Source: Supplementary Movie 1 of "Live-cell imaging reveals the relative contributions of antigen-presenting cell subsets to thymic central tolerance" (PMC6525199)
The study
The authors place developing mouse T cells (thymocytes) on live thymic slices and use two-photon microscopy to follow their movement, their calcium signalling and their contacts with antigen-presenting cells.

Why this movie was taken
It is part of the basic description of the imaging method. OT-I CD8 single-positive thymocytes, whose receptor recognises an ovalbumin peptide, were added to a RIP-mOVA slice, which expresses membrane-bound ovalbumin as a model self-antigen. Dendritic cells are yellow (CD11c-EYFP reporter). Thymocytes carry the calcium dye Indo1 and are pseudocoloured by its emission ratio, purple for low calcium to white for high (colour bar 0 to 2, top). Lines are thymocyte paths, coloured by time and separate from the calcium scale. Single panel, maximum intensity projection through 40 µm of depth, one image every 15 s for about 15 min; clock at lower right. Scale bar 30 µm.

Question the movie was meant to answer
How do the thymocytes move, what is their calcium level, and how are they positioned relative to the dendritic cells over time?

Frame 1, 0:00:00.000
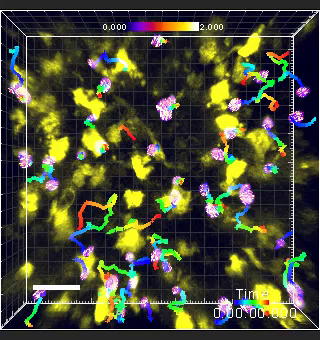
This live slice keeps the thymus's selection environment intact, probably here its medulla given the dense dendritic cells. Medullary thymic epithelial cells, unlabelled here, make tissue-restricted self-antigens. In RIP-mOVA mice these include membrane ovalbumin, which epithelial cells can present directly or pass to dendritic cells for cross-presentation. OT-I thymocytes crawl between these cells, sampling peptide-MHC class I. Strong receptor engagement releases stored calcium and opens calcium entry channels, raising the Indo1 ratio. In other work, sustained signalling of this kind slows thymocytes and can lead to deletion. The movie asks how motility, calcium and dendritic cell position relate.

At the start, small, round thymocytes are scattered among larger, irregular CD11c-EYFP dendritic cells, some apparently touching them and others in the gaps. Most thymocytes show a speckled mix of low and high ratio pixels, while a few, including some overlying dendritic cells, are more uniformly high, so antigen signalling may already be under way in those. Depth projection can make separated cells look joined, so these contacts are provisional. The paths are already drawn for the whole recording and foretell mixed behaviour: some thymocytes will wander tens of micrometres, others will stay nearly in place, including cells away from any visible dendritic cell, where an unlabelled epithelial cell could be the partner.

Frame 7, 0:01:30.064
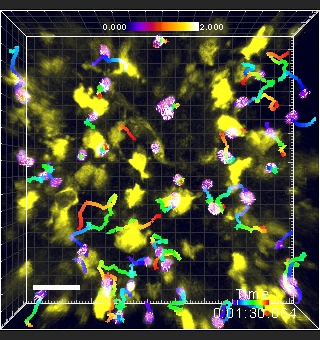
The thymocytes are already behaving in two ways: some keep searching while others hold their place. Near the upper left, one thymocyte crawls about 11 µm in 90 s, roughly 7 µm/min, toward a dendritic cell, and another covers a similar distance in the lower centre. Their ratio stays mixed, as expected if brief sampling has not triggered a strong signal. At the left, one thymocyte moves away from the dendritic cell it had been beside, so that apparent contact was brief or only an overlap in depth.

By contrast, two high-ratio thymocytes overlying dendritic cells barely move, consistent with sustained antigen recognition, in which calcium probably acts as a stop signal. Arrest does not require a visible dendritic cell, though: a central thymocyte cluster also stays put with mixed ratio, perhaps held by unlabelled cells or poorly motile. The dendritic cells largely keep their positions while reshaping their edges and processes, which probably changes the surface available for sampling.

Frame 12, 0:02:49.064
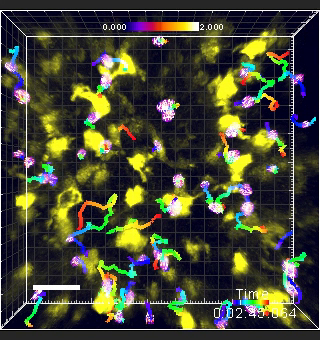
The two behaviours persist, and the dendritic cells themselves now contribute to the encounters. The dendritic cell in the upper left extends a hooked process while its body stretches the other way, bringing its lower end against a thymocyte that has hardly moved. A neighbouring dendritic cell pushes a process between two thymocytes, and the central one extends a thin arm. Actin-driven remodelling probably underlies this, widening the area over which peptide-MHC can be presented. None of these thymocytes shows a clear ratio rise, so proximity alone is not evidence of antigen recognition.

The high-ratio thymocytes on the central and upper right-hand dendritic cells stay within about 5 µm, which strengthens the case for sustained signalling. Just below the latter, another thymocyte creeps about 5 µm against the right-hand dendritic cell; it looks bright there, but EYFP overlap could explain that. Meanwhile, a lower-left thymocyte covers about 12 µm in 75 s, near 9 µm/min, with a mixed ratio. Farther down on the right, what looked like one large thymocyte resolves into two separating cells, more likely a parting or depth overlap than division.

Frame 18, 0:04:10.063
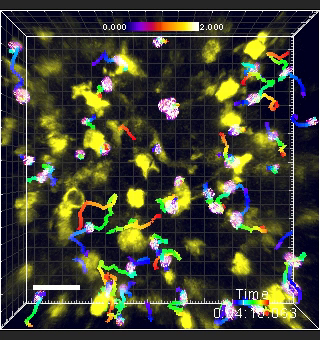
Searching thymocytes keep moving while several apparent contacts loosen, so not every pause beside a dendritic cell is a stable engagement. The upper-left thymocyte crawls about 9 µm onto its neighbouring dendritic cell and looks brighter there, perhaps an early calcium response, but overlap with EYFP could also brighten it. Just below, the dendritic cell draws in its lower end and hooked process, and the thymocyte it had reached slips a few micrometres away, suggesting that brief touch did not hold it.

The lower-left thymocyte turns and covers about 14 µm in 90 s, near 10 µm/min. The two cells on the right diverge, each by about 11 µm, supporting separate migration; one of them crawls over a dendritic cell process toward a stationary thymocyte.

The arrested thymocyte on the upper right-hand dendritic cell looks less uniformly high as their overlap shrinks, so its signal either fell or had been exaggerated by EYFP overlap. The mixed-ratio central cluster remains arrested, so motility and calcium are not tightly linked here.

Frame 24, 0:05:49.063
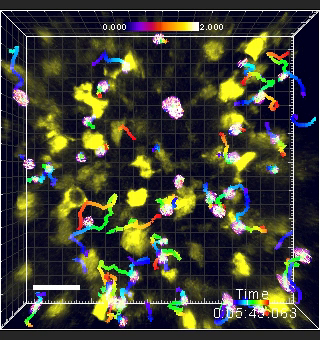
Several migrating thymocytes slow down, and some apparent dendritic cell contacts separate. The lower-left thymocyte advances only about 4 µm in 90 s, near 3 µm/min after about 10, so this is a pause in its search away from any close dendritic cell. The upper-left thymocyte, still bright, shifts about 5 µm onto its dendritic cell. Slowing with a high ratio fits a calcium stop signal, but EYFP overlap remains an alternative. On the right, two thymocytes edge toward a stationary, high-ratio third that has no dendritic cell over it.

On the central dendritic cell, the high-ratio thymocyte slides to the edge while the dendritic cell draws away from a second thymocyte, which stays put. Dendritic cell remodelling can therefore end an apparent contact without releasing the thymocyte.

The stationary central cluster compacts from lobed to oval and now shows more high-ratio pixels; with no dendritic cell nearby, an unlabelled presenting cell is possible. A small thymocyte beside a nearby dendritic process disappears around 5:00, probably by leaving the imaged depth; nothing shows that it died.

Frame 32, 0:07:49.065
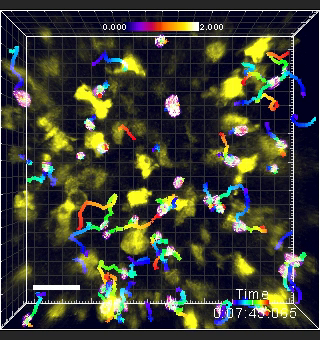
Several thymocytes resume searching, so the earlier slowing was probably a pause in a stop-and-go walk. The lower-left thymocyte travels about 11 µm in 2 min, and one on the upper right, elongated in the direction of travel, crawls about 13 µm, both with mixed ratio.

Elsewhere, migration ends in gathering. On the right, two thymocytes reach the stationary third by about 6:30, and all three then hold together as a tight group. Their ratio is mostly high with little EYFP over them, so this looks like shared arrest, perhaps on an unlabelled presenting cell, rather than crossing paths; an aggregate of OT-II thymocytes without a visible presenting cell is described in this study too. Several others overlap a dendritic cell at the bottom and look very bright, possibly shared antigen sampling, though EYFP overlap may inflate that signal.

Other cells stay arrested. The thymocytes by the central and right-hand dendritic cells shift only about 3 µm even as one of those dendritic cells rounds up, consistent with adhesion outlasting its remodelling. The central cluster keeps its place and its many high-ratio pixels.

The bright upper-left thymocyte disappears from its dendritic cell, probably leaving the imaged depth, so its suspected stop signal remains unconfirmed. Two others appear near a lower dendritic cell, probably entering from another depth.

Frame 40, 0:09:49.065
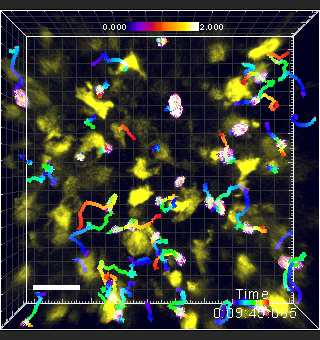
Sustained calcium signalling and arrest now coincide most clearly in the central thymocyte cluster. Its ratio rises gradually until most pixels are near the top of the scale, and it shifts only about 2 µm. With no EYFP signal over it to inflate the ratio, this looks like a real calcium rise, which strengthens the case for antigen recognition on an unlabelled cell, possibly a medullary epithelial cell. Damaged cells losing calcium control remain an alternative.

Other thymocytes keep searching. One on the upper right stretches out and crawls about 8 µm to the neighbouring dendritic cell, without a clear ratio rise. The lower-left thymocyte covers about 12 µm in 2 min.

The thymocyte beside the right-hand dendritic cell shifts about 5 µm away from it, toward another EYFP-positive process that has just brightened, so that hold was not permanent. At the bottom, the very bright group breaks up as its cells separate, favouring a transient gathering, with EYFP overlap exaggerating its signal.

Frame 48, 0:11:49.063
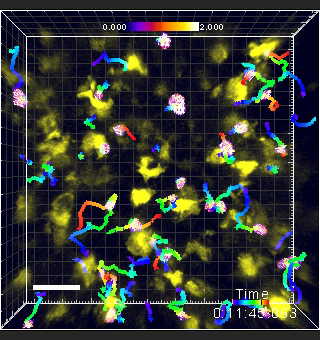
Searching thymocytes turn back on themselves, so the search is a local walk with reversals, which keeps cells re-sampling one neighbourhood. In other work on a tissue-restricted antigen, such confined migration allowed serial contacts with dendritic cells (PMC3660248). The lower-left thymocyte pauses at the tip of its path, turns and comes back, with almost no net displacement. Its ratio climbs to mostly high there, with no EYFP over it, so a pause and a calcium rise coincide without dendritic cell overlap. Another, below the central dendritic cells, pauses and then retraces about 9 µm.

Two others crawl toward dendritic cells. One shifts about 8 µm to the edge of the central one, without a clear ratio rise. The other crawls up to a thymocyte already beside the large round one, until the two overlap; nearby EYFP makes their ratio hard to judge. The upper-left dendritic cell curls a process around a nearly stationary thymocyte, again without clearly raising its ratio, so renewed contact alone does not trigger signalling.

The arrested central cluster rounds up and keeps a high-ratio core, but lower-ratio pixels return at its edges. Its signal may therefore fluctuate, which argues somewhat against irreversible calcium overload.

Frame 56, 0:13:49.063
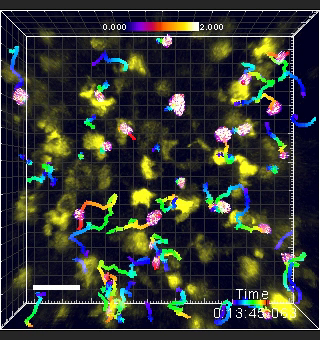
Calcium signalling and physical contact now come apart in the right-hand thymocyte. It crawls about 9 µm off its dendritic cell in 2 min; its ratio dips to mixed as it pulls away, near 12:45, then recovers to mostly high within about 30 s with almost no EYFP over it. Overlap therefore cannot explain the later signal. The cell may have met an unlabelled presenting cell beside the neighbouring high-ratio thymocyte, or its calcium may simply fluctuate. The dip during movement and recovery as it settles fit the inverse relation between thymocyte motility and calcium seen in other work (PMC3660248).

The lower-left thymocyte accelerates to about 26 µm in 2 min, near 13 µm/min, and its ratio drops from mostly high to mixed, as expected if calcium falls when search resumes. One of the two thymocytes beside the large round dendritic cell leaves it, travelling about 13 µm, and the other drops out of view, so that encounter was brief.

The central cluster stays arrested and regains high-ratio pixels, supporting a fluctuating signal. The group on the right also holds together, mostly high. At the upper right, a thymocyte that had been partly hidden against a dendritic cell emerges from its edge and crawls about 9 µm away.

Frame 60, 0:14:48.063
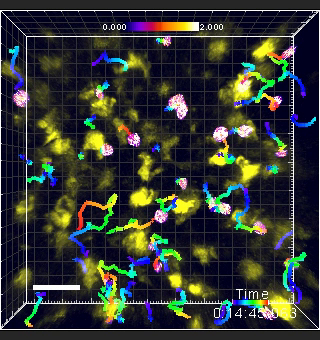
At the close, the system still shows both behaviours, and high calcium still does not map neatly onto dendritic cell contact. The lower-left thymocyte crawls about 10 µm in 45 s, then shrinks and disappears, probably by leaving the imaged depth. Its brightening just before is too brief, in too small a cell, to count as signalling. Another thymocyte travels about 9 µm off a faint dendritic cell with a mixed ratio. One near the central dendritic cells moves about 5 µm toward the brightest and rounds up, perhaps beginning to pause.

The central cluster stays arrested but becomes two-lobed, so it probably contains at least two thymocytes; lower-ratio pixels return mainly in one lobe, so their calcium may fluctuate separately. The right-hand high-ratio pair barely moves, consistent with continued signalling, possibly on an unlabelled epithelial cell. At the upper right, a thymocyte slides about 5 µm onto a dendritic cell and looks brighter, but EYFP overlap could explain that.

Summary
In the thymus, CD8 thymocytes test their receptors against self-peptides on epithelial and dendritic cells; strong recognition raises calcium and, in other work, arrests cells and leads to deletion hours later (PMC3660248). Here, some OT-I thymocytes searched while others stayed arrested throughout, including one on the left and one at the upper right that kept beside the same dendritic cells. Searchers walked stop-and-go; the best-followed, at the lower left, moved at about 3 to 15 µm/min. It paused near 5:45, turned back near 11:00 with a rising ratio, ran on with a falling ratio by 12:45 and left view by the end. Dendritic cells mostly kept their places but extended, curled and withdrew processes, as at 2:45 and 11:45, making and breaking apparent contacts, usually without a clear calcium rise. The central thymocyte cluster, with no visible dendritic cell on it, stayed arrested; its ratio rose by 9:45, then fluctuated. Three thymocytes on the right met by 6:30 and held together to the end, mostly with high ratio. Arrested thymocytes drift the same way by about 3 to 8 µm, along with the EYFP pattern, so true arrest is tighter than the paths suggest. (Times are from the on-screen clock; some earlier labels differ by 3 to 5 s.)

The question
Partly answered. Movement is clearest: the paths, and the frames from 0:00 to 14:45, show both wandering and confined thymocytes. Calcium is mostly mixed in searchers and higher in several slow cells, best shown by the central cluster at 9:45 and the right-hand group, but slow cells with mixed ratios make the link loose. Thymocytes lie both against dendritic cells and in gaps; many apparent contacts are brief, and a few last the whole movie. True contact is uncertain, because the projection merges 40 µm of depth, EYFP can inflate the ratio, and the EYFP signal dims by about half. This movie alone cannot show that ovalbumin caused any signal. The companion movie of a slice without ovalbumin supports it: ratios there are somewhat lower, though overlapping, and its caption reports rapid migration with calcium near baseline.

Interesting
First, two thymocyte groups combine arrest with high calcium away from any overlying dendritic cell: the central cluster, and the three cells that gathered on the right by 6:30. They could share an unlabelled epithelial partner, hold one another, or, in the cluster's case, be damaged. Confidence is good for the arrest and high ratio, low for the cause. Label epithelial cells, add a viability dye, and compare slices lacking ovalbumin or with MHC class I blocked.

Second, the right-hand thymocyte leaves its dendritic cell between 11:45 and 13:45; its ratio dips near 12:45, then recovers by 13:15 with almost no EYFP over it. A second presenting cell may take over, or its calcium may fluctuate on its own. Confidence is moderate, from one cell. Measure calcium against three-dimensional contact distance in many cells, with epithelial cells labelled.

Third, an EYFP-positive cell on the left forms a ring about 12 µm across around a dark centre, from 0:00 onward and clearest from 2:45 to 4:15. It could be wrapping or engulfing an unlabelled cell, or the dark space could be its own nucleus or a vacuole. In other work on RIP-mOVA slices, OT-I thymocytes died in contact with or inside phagocytes, and some phagocytes share the CD11c marker (PMC6957271). Confidence is low. Label resident thymocytes and nuclei, add an apoptosis reporter, and inspect single optical sections.

